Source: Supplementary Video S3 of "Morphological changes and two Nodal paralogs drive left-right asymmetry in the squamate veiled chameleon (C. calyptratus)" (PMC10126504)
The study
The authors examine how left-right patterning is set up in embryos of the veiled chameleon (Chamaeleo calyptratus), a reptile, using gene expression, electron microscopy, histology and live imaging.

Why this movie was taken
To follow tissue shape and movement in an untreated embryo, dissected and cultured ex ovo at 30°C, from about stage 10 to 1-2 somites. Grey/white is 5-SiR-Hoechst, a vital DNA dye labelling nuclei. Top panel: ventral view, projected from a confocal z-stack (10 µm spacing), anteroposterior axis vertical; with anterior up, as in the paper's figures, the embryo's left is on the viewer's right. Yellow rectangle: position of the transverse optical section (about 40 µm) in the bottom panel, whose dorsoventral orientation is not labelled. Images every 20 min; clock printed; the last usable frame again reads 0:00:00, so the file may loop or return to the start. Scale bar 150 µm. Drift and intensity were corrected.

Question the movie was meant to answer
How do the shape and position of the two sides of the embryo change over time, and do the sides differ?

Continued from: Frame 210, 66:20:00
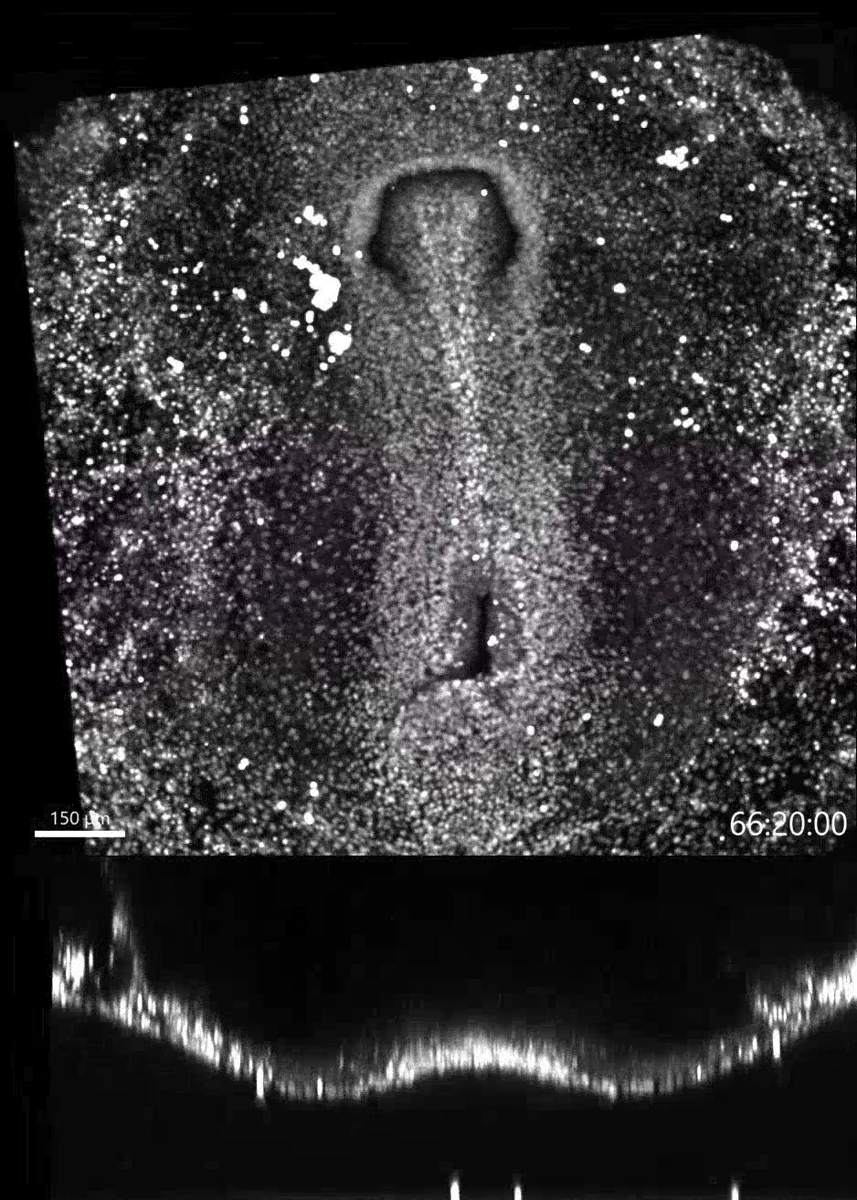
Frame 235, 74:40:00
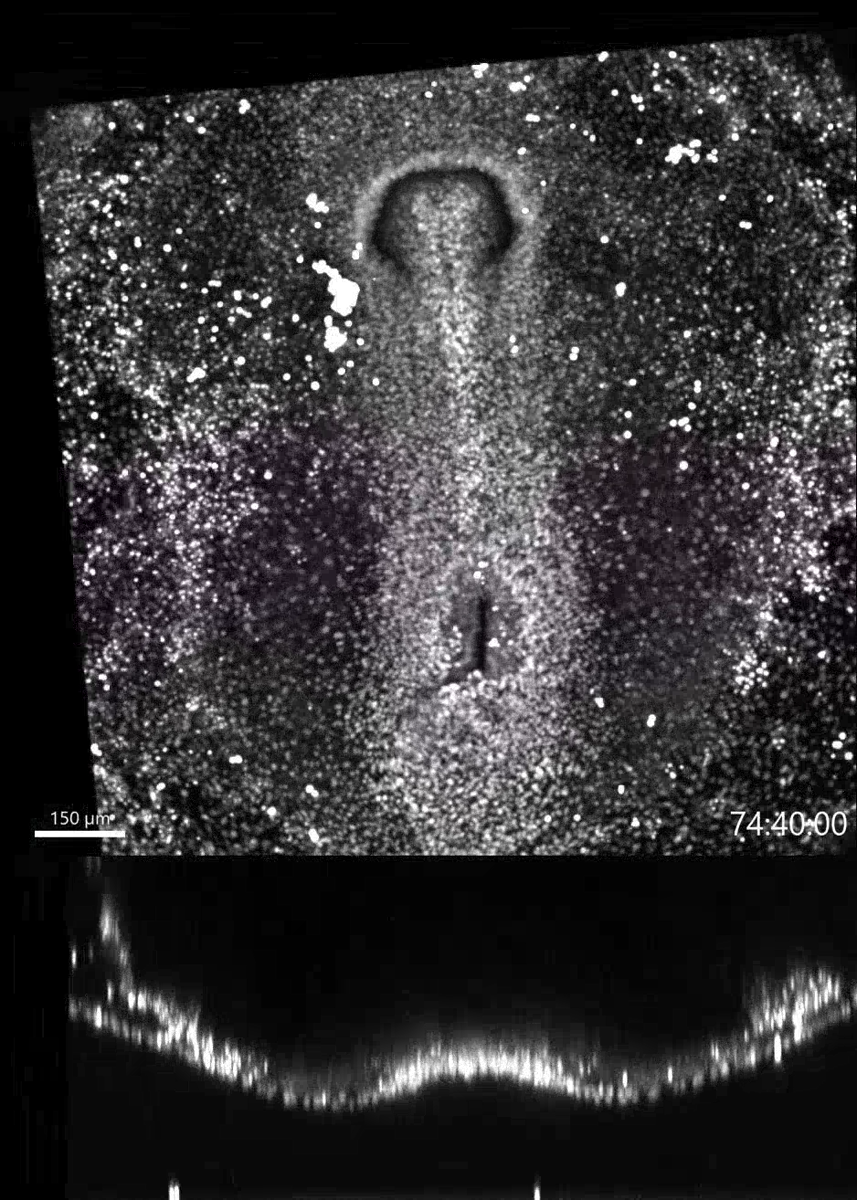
The embryo is mainly reshaping its head, probable canal mouth and outer flanks, while axial width and head-to-pit distance hold steady. The recess around the head plate gradually loses its angular corners and becomes a smooth arch, consistent with the head fold rounding as it shapes a future foregut pocket. Axial nuclei still creep headward at about 2.7 µm per hour while tissue behind the pit moves back at about 3, so the axis goes on stretching slowly. The pit's opening shortens and thins to a fine slit but has not sealed. Behind it, the crease on the presumed right of the posterior lip becomes shallower but remains, so the lip is still unevenly outlined.

Late in the interval the midline seam becomes broader and more diffuse behind the head, so it no longer supports steadily tightening notochordal packing; its cells may be leaving clear view.

On the presumed-right flank, two rows of nuclei gradually separate in section, as they did on the left. Paired separation suggests tissue layers parting, perhaps mesoderm or an early body cavity, rather than the chance fold I favoured. It also makes the sides more alike. No somite boundaries are clear.

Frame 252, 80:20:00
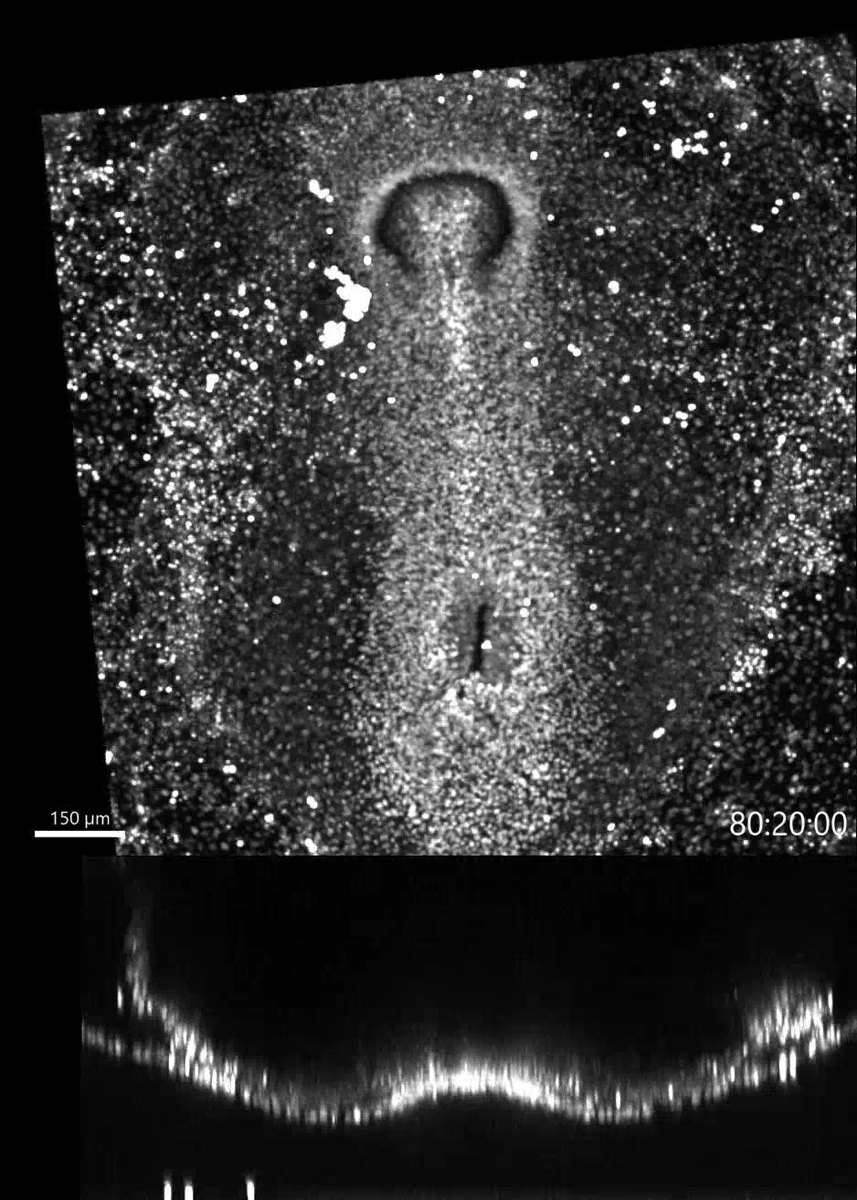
The embryo's head-trunk junction and midline are tightening while its overall proportions hold. The sides of the head recess curve in a little behind the head plate, giving it a rounder, bulb-like outline, consistent with continued rounding of the head fold. Just behind it, the midline nuclei gradually draw back into a thin, dense seam, so the broadening I noted earlier was temporary. Notochordal packing or endodermal closure is again plausible, but only near the head, because the seam stays diffuse farther back.

The probable canal mouth remains an unsealed slit, now about 110 µm long, still leaning a few degrees with its anterior end toward the presumed left. The crease on the presumed right of its posterior lip reopens as a clear oblique groove around 77:00, then fades by about 80:00 as bright nuclei fill the lip. That one-sided groove is probably closing, though local focus could also hide it.

In section, both flanks' upper nuclear layers stand farther from the lower ones, supporting layer separation on both sides, though cavity formation remains a guess. Ridge and troughs stay matched, giving no sign of progressive axial asymmetry. No somite boundaries are clear.

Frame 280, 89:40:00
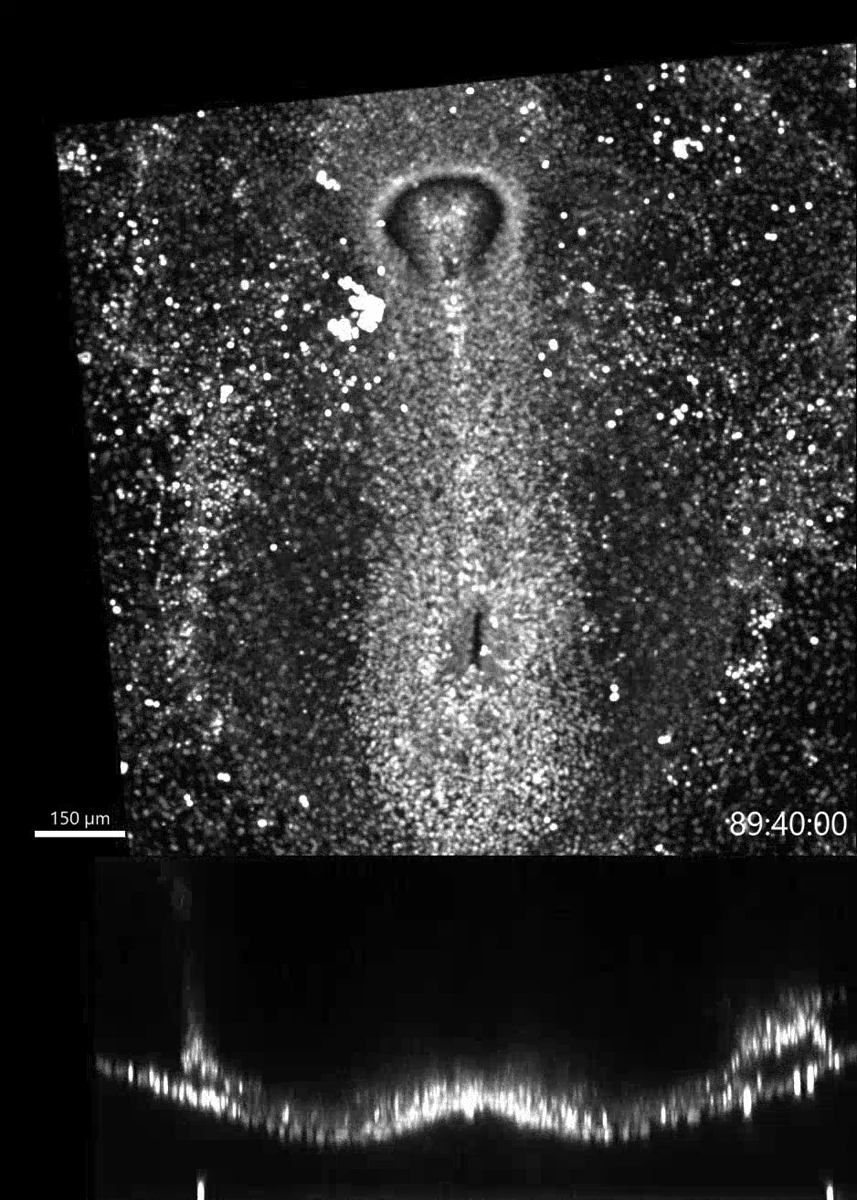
The embryo's head fold and probable canal mouth keep tightening while its outer tissue layers pull apart. The head recess gradually narrows from about 220 to 200 µm, and its sides now taper backward into the midline seam, as expected if the folds are drawing in to shape a future foregut pocket. Axial nuclei creep headward at only about 1 µm per hour, so the axis has nearly stopped stretching. The canal slit shortens to roughly 90 µm and keeps its slight lean without increasing it, so that lean is not growing sidedness. The oblique crease beside the posterior lip is gone.

On the presumed right, the upper layer steadily peels inward from the margin by about 70-80 µm and stretches into a thin, upright sheet. Because this sheet continues into the upper nuclear row, I would now read that row as a detaching or folding epithelium, perhaps extraembryonic, rather than an early body cavity. On the presumed left, the upper layer instead arches over a widening, apparently enclosed gap. These margins differ, but the ridge and troughs stay matched, and no somite boundaries are clear.

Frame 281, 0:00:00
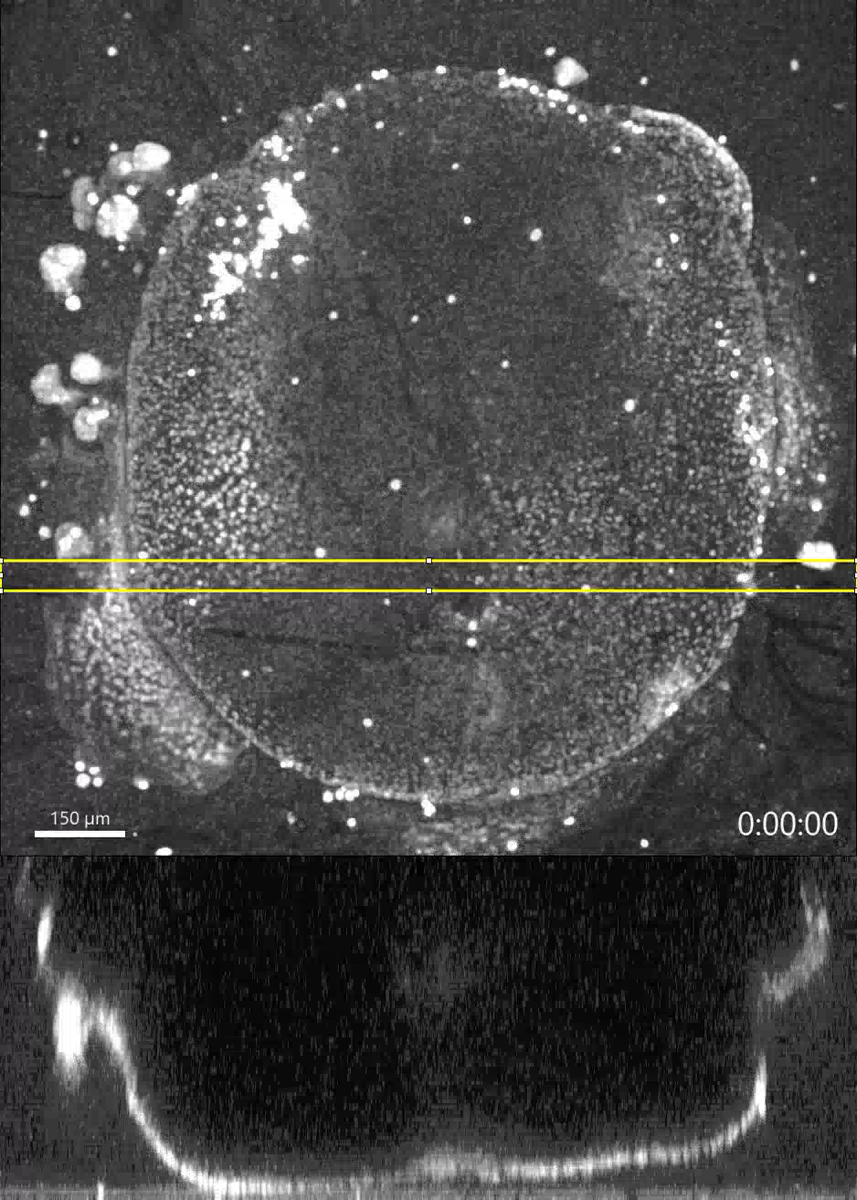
The embryo does not revert here: the clock returns to 0:00:00 and the starting tissue reappears, so the movie has looped and no new development is shown.

Set against 89:40, this start shows what the culture achieved. A broad sheet with a nearly flat floor and steep walls, no clear axis and only a vague posterior dark spot became a dense axial band with a head fold, a midline seam and a slit-like probable canal mouth. In section the faint midline thickening became a ridge between two troughs, while the walls opened into gentle slopes. Nuclei streamed inward from both flanks, headward ahead of the canal and backward behind it, so convergent extension made much of the axis; the trunk tissue roughly doubled in length. Packing and folding probably added to the narrowing, and clearer deep signal exaggerates the contrast.

The slit ended roughly midway between the axial borders, so its earlier off-axis position did not last. The deeper presumed-right trough of the start had also levelled, and the crease beside the posterior lip had come and gone. The sides finally differed mainly at their margins, which does not exclude asymmetric gene expression.

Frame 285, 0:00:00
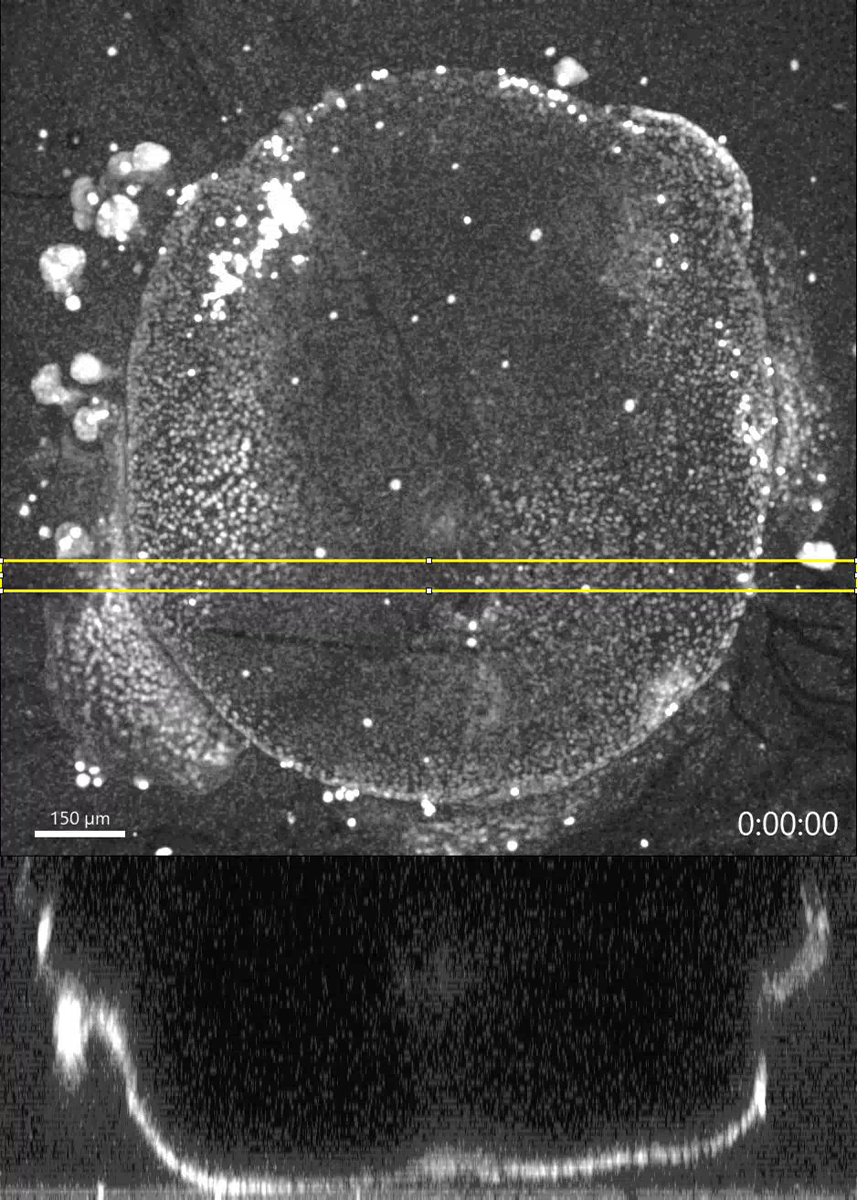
The embryo does not change here: the clock stays at 0:00:00, and every nucleus, loose body and margin keeps its place, both in ventral view and in section. The same starting time point is being held on screen, so no developmental time passes, and the slightly crisper nuclear texture at the end reflects image encoding rather than dye uptake or cell behaviour. My statement that the movie has looped is therefore only partly supported, because it has returned to the start but is not replaying development.

The stillness adds nothing about left-right patterning. It shows only that the uneven margins and tilted floor were already present when imaging began, so those particular differences cannot be credited to movements during the culture. Whether they arose in the egg or during dissection and mounting remains unknown.

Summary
The embryo is a gastrulating sheet that builds a body axis around a midline and a probable blastopore canal. At 0:00 its floor is nearly flat and its walls steep. By 4:40 the floor begins to ridge and a pit becomes sharp, widening to about 9:40 and then receding. From about 2:30 nuclei stream headward ahead of the pit and backward behind it, while both flanks move inward. This convergent extension is fastest until about 19:00, and flank convergence largely ends by 42:00. Trunk tissue followed from 5:00 roughly doubles in length by 89:40, while tissue spanning the axis and nearby flanks halves in width. A midline strip bordered by nuclei appears from about 7:20 and draws together into a seam from about 40:20, perhaps notochordal cells packing or endoderm closing. A head crescent (18:40) becomes a recess, whose front edge moves back from about 37:00 while axial tissue slides headward beneath it, probably forming a foregut pocket. The two movements cancel, so head-to-pit distance changes little. The pit closes to a slit but never seals. Meanwhile the walls unfold, and nuclear layers separate on both flanks. No somites are visible by 89:40, and the return to 0:00:00 adds no development.

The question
Partly. The sides differ in shape for much of the culture, but the axis ends nearly symmetrical. The presumed-right trough is clearly deeper, with the difference at its largest from about 21:00 to 37:00, then levels by 60:00. A second embryo filmed in the same study also starts with the deeper floor on the presumed right and evens out, so chance tilt is a less satisfying explanation, but two embryos do not establish handedness. Flank cells come in from both sides; the presumed right is faster at 18:40-28:40, whereas in the second embryo the presumed left moves farther, so no consistent bias in convergence appears. A crease beside the posterior lip stays on the presumed right from about 32:40 to 79:00. The pit begins off-centre and ends nearly central. The margins differ throughout, but were already uneven at 0:00. Projected nuclear movements in so few embryos cannot exclude asymmetric cell behaviour or gene expression.

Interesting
The deeper presumed-right floor could be an early, patterned asymmetry of shape rather than mounting (low to moderate confidence). Imaging several embryos mounted in opposite orientations, and comparing trough depth with the onset of Nodal expression, would test it.

The canal mouth closes unevenly, with its lip crease only on the presumed right for almost two days. Local contraction or ingression could cause this, but the second embryo shows no such clear crease, so individual folding is as likely (low confidence). Tracking membrane-labelled cells in several embryos, with and without myosin inhibition, would test it.

Axial narrowing exceeds lengthening, most clearly at about 18:40-32:40. The movements are fairly certain; the remaining mechanism is not, and cells may also fold or move into deeper layers. Three-dimensional cell tracking and tissue-thickness measurements would separate these.

The anterior lobe repeatedly swells and collapses until about 16:00. Fluid pumping by an epithelium that leaks and reseals could explain this, though whether it occurs in the egg is unknown. I am confident of the cycles, moderately of the cause. Following an impermeant fluorescent tracer, blocking ion transport and comparing intact embryos would test it.

